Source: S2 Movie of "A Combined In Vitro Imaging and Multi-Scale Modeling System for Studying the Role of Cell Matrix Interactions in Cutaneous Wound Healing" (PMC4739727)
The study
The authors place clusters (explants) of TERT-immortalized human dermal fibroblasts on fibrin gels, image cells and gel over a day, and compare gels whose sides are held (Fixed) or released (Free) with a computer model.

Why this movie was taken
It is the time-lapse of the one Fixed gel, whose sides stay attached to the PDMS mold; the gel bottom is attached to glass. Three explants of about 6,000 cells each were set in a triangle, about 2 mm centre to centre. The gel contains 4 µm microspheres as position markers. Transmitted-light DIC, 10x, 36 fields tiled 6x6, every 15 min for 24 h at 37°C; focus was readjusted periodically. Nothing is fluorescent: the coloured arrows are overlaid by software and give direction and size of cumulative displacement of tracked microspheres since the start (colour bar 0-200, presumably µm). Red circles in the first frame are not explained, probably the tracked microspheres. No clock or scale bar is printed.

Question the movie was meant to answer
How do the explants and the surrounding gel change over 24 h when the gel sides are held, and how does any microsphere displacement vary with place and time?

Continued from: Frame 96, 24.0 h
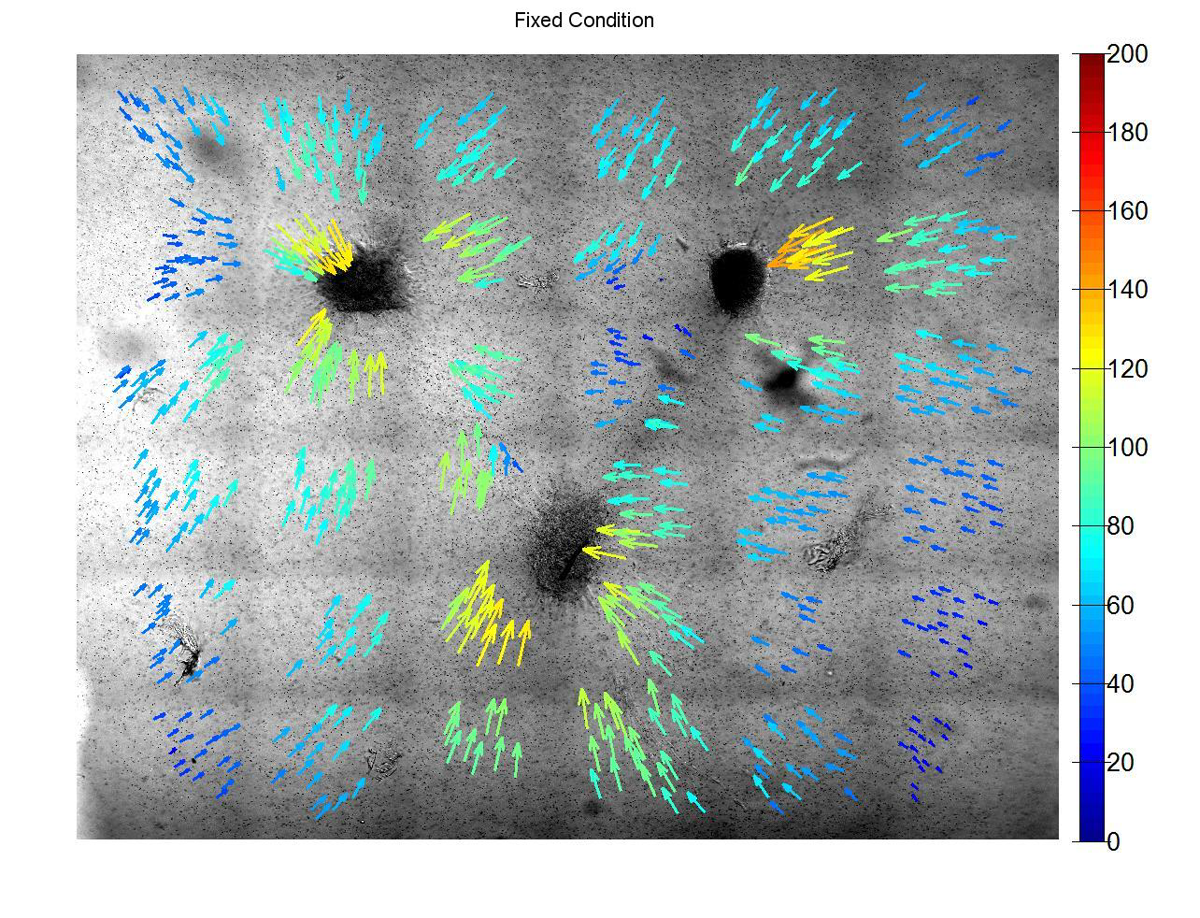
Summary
Dermal fibroblasts grip fibrin, in other work through integrins and actomyosin (PMC2711623), and pull it inward against a gel anchored below and at its sides. The pull is under way from the first 15 minutes and then slows steadily. Outside the compact cluster the matrix moves at about 18 per hour on the scale at first, 7 between 2.8 and 5.8 h, 5 until 12.9 h, and 2 late in the day. Beads beside the clusters had moved 40-50 by 2.8 h, and the largest displacements were 120-140 by 24.0 h, with no general recoil, so grip persisted. Tightening matrix, fading contractility or plastic yielding of fibrin could each explain the slowing. In other work, fibroblasts in collagen also move the matrix most in the first two hours while force rises and then holds (PMC2764386).

The clusters tighten: the compact one covers nearly a fifth less area by 24.0 h, and the elongated one becomes about a fifth shorter and rounder. Radial lines appear around the clusters, clearest on the broad one from 9.9 h. A strand about 200 µm long runs from the compact cluster into open gel, seen from 17.2 h, and thickens at its base by 23.5 h. These are protrusions or taut fibrin. No departing cells or continuous new tract between clusters could be identified.

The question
The movie answers this partly. Matrix movement is clear: beads mostly converge on the triangle, fastest at the start and still creeping at 23.5 h. By 24.0 h displacement is largest just outside the compact cluster (120-140) and beside the other two (115-125), 80-110 about a millimetre outward from the elongated cluster, about 30 on the compact cluster's inner side, and only 10-25 in the far corner. The 6.6, 12.9, 17.4 and 24.0 h frames show this progression. The explants compact, but outgrowth and fibre alignment remain unresolved. A local jump at 17.2 h is almost certainly tracking catching up after a refocus. In the authors' companion Free gel, beads also move inward from the first 15 minutes, but the most displaced tenth reaches nearly 180 by 24 h, against about 120 here. Held sides therefore probably limit how far the matrix travels rather than when pulling begins, though this is one gel of each kind.

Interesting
1. Two clusters contract one-sidedly. The compact cluster's outer edge moves inward by roughly 60-80 µm and the elongated cluster's outer end by about 100 µm, while their inner edges hardly shift. Neighbours may balance the pull on the inner side. The asymmetry is clear; the cause is a guess. A lone cluster, or laser ablation of one neighbour, would test it.

2. The broad cluster, rounded at first, is angular by 9.9 h, with a straight edge facing the elongated cluster and spikes fanning from its ends. Tension may be concentrating at its corners, where cells or fibrin bundles pull hardest. I am fairly sure of the shape and unsure of the mechanism. Labelled actin and fibrin would test it, as would blebbistatin, which should round the corners if myosin maintains them.

3. Beads around the clusters blur gradually from about 3-10 h until refocusing at 17.2 h, while mid-triangle and much of the outlying gel stay sharp. The cells may be pulling the gel up or down as well as inward, which in-plane arrows would miss; uneven focus across the tiled image is the alternative. The local blur is clear, the vertical movement a guess. Image stacks through the gel would test it.

